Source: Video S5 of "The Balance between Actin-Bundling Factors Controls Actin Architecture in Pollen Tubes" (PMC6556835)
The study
The authors compare Arabidopsis pollen tubes lacking different actin-bundling proteins, FIMBRIN5 (FIM5) and the LIM-domain proteins PLIM2a and PLIM2b, singly or in combination, to learn how these proteins work together on the actin bundles in the shank (the part of the tube behind the tip) and on the traffic that uses them.

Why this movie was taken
It is part of the intracellular trafficking tests. All tubes express Lat52:YFP-ARA7, a fluorescent marker of endosomes, shown as white spots on grey. Four panels, left to right, one tube each: WT, fim5 mutant, plim2a plim2b double mutant, fim5 plim2a plim2b triple mutant. Numbered coloured circles and lines are tracks added by the authors to selected endosomes; colours only tell tracks apart. Nine frames, 4 s apart, with a printed clock from 0 to 32 s. No scale bar is visible in the first and last frames.

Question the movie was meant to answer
How do the labelled endosomes move in each genotype, in path and in speed?

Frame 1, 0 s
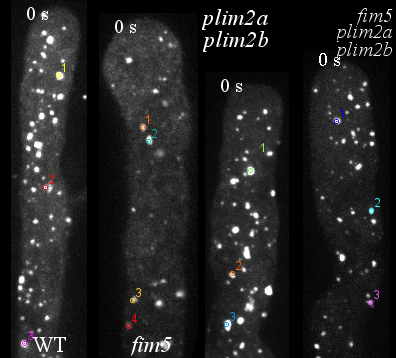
Each panel shows the end of one growing-type cell, a pollen tube, which extends only at its apex and depends on long-range transport through the shank behind it. In angiosperm tubes generally, myosin XI motors carry organelles along actin bundles, tipward near the cortex and back through the centre, the "reverse fountain". FIM5 crosslinks actin filaments and the PLIM2 proteins also bundle them. In fim5 tubes generally, shank filaments are curved and disorganised and cytoplasmic streaming is slower (PMC4892729), so the tracks may be present but poorly aligned. YFP-ARA7, a Rab5-type GTPase driven by a pollen promoter, marks endosomes, whose paths and speeds will report how usable those tracks are.

At 0 s the endosomes can be placed but not yet judged for movement. The WT tube is fairly slender and carries many discrete endosomes along its shank, with few in the extreme apex. The fim5 tube has a swollen end, fewer distinct endosomes and relatively more diffuse signal, perhaps cytosolic or out-of-focus marker. The plim2a plim2b tube is rich in endosomes, some large enough to be clusters. The triple mutant is irregular in width, with endosomes scattered from the subapex to the shank. The odd outlines suggest disturbed growth, but one tube per genotype cannot establish that, nor whether endosome number differs.

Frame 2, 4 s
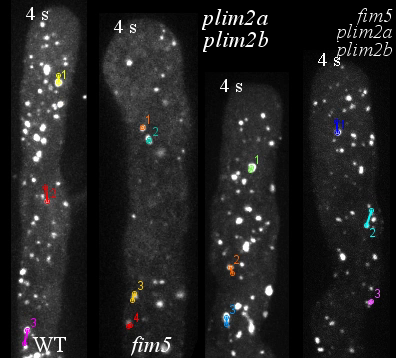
The endosomes are now being carried unequally, and in WT both directions of traffic appear within one interval. One WT endosome at the flank advances tipward (track 3) while one near the centre retreats along the shank (track 2), by similar distances. That fits the reverse fountain, probably myosin running on parallel actin bundles; track 1 moves rearward about half as far.

In fim5, three of four tracked endosomes barely shift, and only track 3 takes a short tipward step. Several untracked endosomes also hold position, perhaps because they are tethered or lack an aligned bundle to follow. The tracked plim2a plim2b endosomes make short, mostly tipward steps, but near the base an untracked bright cluster probably runs rearward about one and a half times as far as WT endosome 3 moves, its tail trailing toward the tip. Both directions of traffic, and fast transport, therefore appear to survive there.

The triple mutant is mixed: tracks 1 and 2 cover WT-like distances rearward, while track 3 hardly moves. Track 2 does so near the flank, where tipward traffic is expected, perhaps on a misoriented bundle. So fast transport is not abolished, but single steps cannot yet show path shape, and panel scales may differ.

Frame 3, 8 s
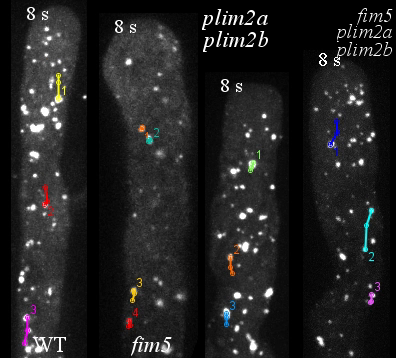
Transport in WT now proves intermittent but mainly axial. Track 1's endosome speeds up, covering more than twice its previous distance rearward, while track 2 slows to under a third of its last step and edges sideways. Track 3 keeps a steady tipward course along the flank. Motors probably engage, pause and re-engage on continuous axial bundles.

In fim5, endosomes 1 and 2 jiggle in place, tracks 3 and 4 creep tipward, and most bright untracked endosomes stay put. Two intervals of this favour lack of usable tracks or tethering over a brief pause. The tracked plim2a plim2b endosomes keep moving tipward along fairly straight paths; track 2 speeds up, 3 slows and 1 stays slow. The tailed cluster near the base continues rearward, nearly as far as before, so the tube still carries an opposed, rearward stream.

The triple mutant makes the longest tracked step: track 2 travels rearward after leaving the flank obliquely, then turns along the axis. That weakens my misoriented-bundle guess, since it may simply be joining the return stream. Track 1 bends sideways, perhaps switching bundles, and track 3 starts slowly tipward. So fast motility persists here, but with turns.

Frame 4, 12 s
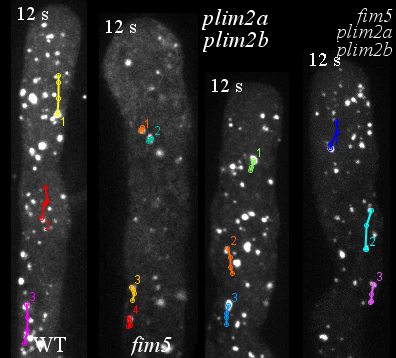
WT endosomes now sustain or recover their runs. Track 1 covers nearly its previous distance rearward, track 2 resumes at a similar speed after its pause, and track 3 keeps its steady tipward course. The restart in the original direction supports motors re-engaging on the same axial bundle or a parallel one. Most untracked WT endosomes have shifted too far to match individually, so this traffic is general.

In fim5, endosomes 1 and 2 still only jiggle, 3 and 4 creep tipward, and several untracked ones hold their places. That is now three intervals without a long tracked run. In plim2a plim2b, tracks 2 and 3 move tipward at about two-thirds of WT track 3's step on screen, 3 having sped up, while track 1 remains slow.

In the triple mutant, endosome 2 stops abruptly after its longest run and track 1 slows sharply, while track 3 accelerates tipward. The stalled endosomes may have reached bundle ends or gaps, but WT endosomes pause too, so whether they restart matters.

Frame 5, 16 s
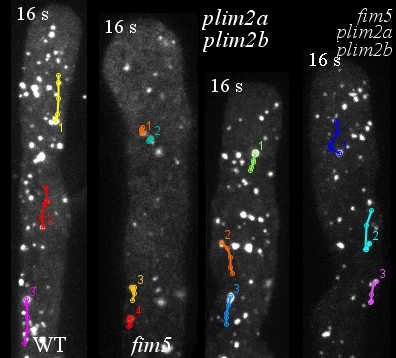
The triple mutant's stalled endosomes do restart, but on new headings. Endosome 1 swings back across the tube, and endosome 2 reverses a short way tipward after its long rearward run, while endosome 3 slows. WT endosome 2 had resumed rearward after its pause, so these turns suggest motors switching onto crossing or oppositely oriented filaments, as poorly aligned actin would allow; drift after detachment could also explain such short steps.

All three WT endosomes slow but hold their axial headings, 1 and 3 to about two-fifths of their last step and 2 to about seven-tenths. The WT apex has meanwhile extended by about 4% of the tube's width since 0 s, while the fim5 apex has not measurably moved, so this traffic runs in a tube that is growing.

In plim2a plim2b, endosome 1 speeds up and 3 continues tipward, while 2 veers obliquely toward the flank, the first clear bend there. A large neighbour probably jumps tipward about twice as far, so fast transport persists.

In fim5, endosome 1 begins to edge rearward and one in the swollen end shifts slightly the same way, while the other tracked endosomes only jiggle. This interval separates WT from the triple mutant by path more than speed.

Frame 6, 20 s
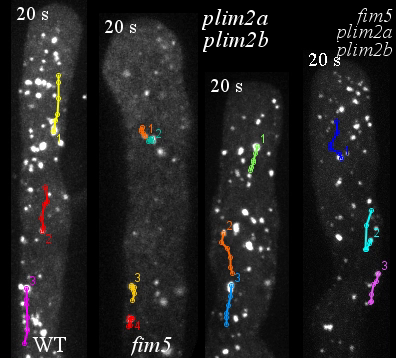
Transport in WT recovers along the lines it already had. Endosome 1 speeds up rearward and endosome 3 tipward after their shared slowdown, while endosome 2 slows further without turning, as expected if motors pause and re-engage on continuous axial bundles.

In plim2a plim2b, endosome 2 bends back from its oblique excursion and resumes its tipward course, so it probably changed bundles without losing direction. Endosome 3 matches WT endosome 3's step on screen. One large endosome beside track 2 probably jumps farther tipward still, repeating its last step, while its neighbour barely moves, so engagement with tracks seems to differ endosome by endosome.

In the triple mutant, endosome 1 turns again, now rearward, and endosome 3 speeds up tipward. Endosome 2 creeps on tipward, a persistence that slightly favours slow transport over drift.

In fim5, endosome 1 makes a second short rearward step in a row, now oblique, so it is not wholly immobile. The other tracked endosomes barely shift, and none makes a long run.

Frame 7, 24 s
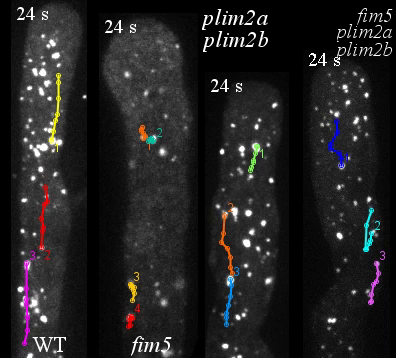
WT endosomes now make some of their longest runs without leaving their lines. Endosome 3 travels tipward about twice its last step, roughly matching the triple mutant's earlier longest step, while endosome 2 recovers from its slowdown and 1 continues rearward. Two opposed streams thus keep their axial paths through repeated pauses.

In plim2a plim2b, endosome 2 also makes its longest step, straight tipward, and a large neighbour probably moves with it, perhaps on the same or a parallel bundle. Endosome 1 stalls, 3 slows and several large endosomes stay put, so tracks here can support fast runs, but engagement remains uneven.

All three triple-mutant endosomes hold their headings this time, so turning is episodic. Endosome 2 speeds up through a third tipward step, which further favours motor transport on an oppositely oriented filament over drift.

In fim5, endosome 1's oblique step leads nowhere, and tracked and several untracked endosomes barely move, consistent with few usable tracks or tethering.

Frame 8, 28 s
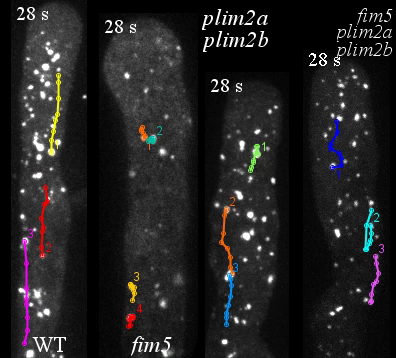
Triple-mutant transport loses its axial heading again: endosome 1 turns almost at right angles and crosses the tube, covering slightly more distance than WT endosome 2 does along its axis. Motion that directed looks more like a motor switching to a transverse filament than a failing motor, though detachment and drift could also explain a single step. Endosome 2 makes a fourth tipward step, running back just beside its earlier rearward path, so oppositely oriented filaments probably lie close together there.

WT endosome 3 nearly repeats its long tipward run, while 1 and 2 continue rearward on their lines.

In plim2a plim2b, endosome 1 backs up along its own path, the first clear tracked reversal here. Endosome 2 slows sharply while its large neighbour probably jumps tipward again, which argues against the two simply moving together; each probably engages its track independently.

The fim5 endosomes still only jiggle, and untracked ones hold position.

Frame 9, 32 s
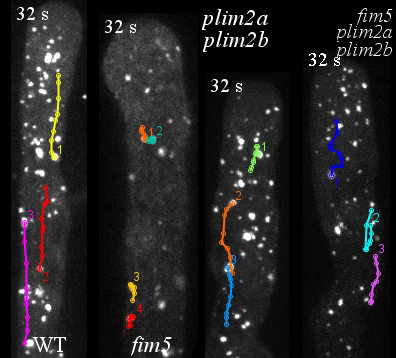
WT traffic ends much as it ran, with endosome 3 making another long tipward run along the flank and endosome 2 continuing rearward, while endosome 1 slows and edges obliquely. Both opposed streams have covered long, nearly axial paths, as motors on continuous aligned bundles would. The WT tube has grown too, its apex now about a tenth of a tube width ahead of its 0 s position; the plim2a plim2b apex has advanced about half as far, the triple mutant's barely and fim5's not measurably. Transport and growth thus fail together in this fim5 tube, though that does not show which limits which.

In the triple mutant, endosome 1 turns from its transverse step back to a rearward course. A directed move after each bend favours repeated switching between misaligned filaments over drift. Endosome 2 probably barely moves, and track 3 gains no visible step, whether through pausing or loss from focus.

In plim2a plim2b, endosome 2 veers obliquely inward while still advancing, 3 continues tipward and 1 hardly moves. Travel there is mostly axial but uneven.

The fim5 endosomes stay near their starting sites. In these tubes, then, the fim5 defect is mainly little travel. The triple mutant's is tortuous travel in two of three tracks, since endosome 3 went nearly straight tipward along the flank; one tube each cannot explain why the triple mutant moves more.

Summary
Pollen tubes carry endosomes through the shank on actin bundles, probably by myosin XI, generally tipward at the flanks and back through the centre. In WT, both streams were visible from 0 to 4 s and kept nearly axial paths to 32 s. Endosomes slowed and recovered without turning back, endosome 3 running farthest from 20 to 32 s, as expected of motors pausing and re-engaging on continuous, aligned bundles. The WT apex extended by about a tenth of a tube width over the movie.

In fim5, tracked endosomes jiggled or crept, each ending less than a quarter as far away as any WT one, and the apex did not measurably advance. Curved, disorganised shank actin and slow streaming are known in fim5 (PMC4892729), so tracks were probably misaligned, or the endosomes tethered. In plim2a plim2b, endosomes 2 and 3 travelled mostly tipward, with bends in track 2 (12–20 and 28–32 s), while endosome 1 stalled and backed up (20–28 s). Untracked ones probably ran as fast as in WT, a cluster rearward (0–8 s) and a large endosome tipward (12–28 s).

In the triple mutant, fast steps persisted but headings changed in two of three tracks. Endosome 2 ran rearward until 8 s, paused, then returned tipward from 12 s, and endosome 1 turned repeatedly (12–32 s), probably by switching between misaligned filaments; endosome 3 went nearly straight tipward until 28 s. Actin and motors were not imaged here, so these mechanisms are inferred.

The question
The movie answers partly: clearly for these tracked endosomes, not for genotypes. WT endosomes move far along nearly straight axial paths in both directions, with varying speed; net displacement is about 98% of path length or more. The fim5 endosomes show little net travel, and about a third of all its endosomes, mostly untracked, have one within a few per cent of a tube width of their position 4 s later, against chance level in WT. The tracked plim2a plim2b endosomes move mainly tipward, at uneven speeds and with some bends; endosome 2 can match fast WT steps. Triple-mutant endosomes can also move fast, but two of three bend or double back, with net displacement about 80% and 20% of path length. The tracks at 16, 24 and 32 s show this best; 8 s shows the triple mutant's fast run. One tube each, three or four chosen endosomes, 4 s sampling and no visible scale bar prevent absolute speeds or statistical comparison.

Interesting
1. Endosomes travel more in the triple mutant than in fim5 (0–32 s). PLIM2 proteins might, without FIM5, hold actin in an arrangement that hinders transport, such as a curved, tangled network; removing them might leave sparser but partly longitudinal bundles. Confidence: high for these tubes, low for genotype and cause. Test: track many tubes blindly, image actin alongside endosomes, and restore PLIM2a or PLIM2b to the triple mutant.

2. Triple-mutant endosome 2 returns tipward beside its rearward path (12–28 s), about a tenth of a tube width nearer the flank. Oppositely oriented filaments may lie close together, or it may have crossed from the return stream into the tipward one. Confidence: high for the reversal, moderate for the cause, since cytoplasmic flow could also carry it. Test: fast two-colour imaging of actin and endosomes, checking whether neighbouring particles drift together, and acute myosin inhibition.

3. The fim5 tube, the one whose apex does not advance, keeps fewer distinct endosomes and relatively more diffuse marker throughout. Poor transport might alter endosome distribution, or less ARA7 might be membrane-bound. Confidence: high for this tube, low for the cause, because focus and expression could explain the marker pattern. Test: z-stacks of tubes matched for expression and growth rate, membrane fractionation, and a second endosome marker.

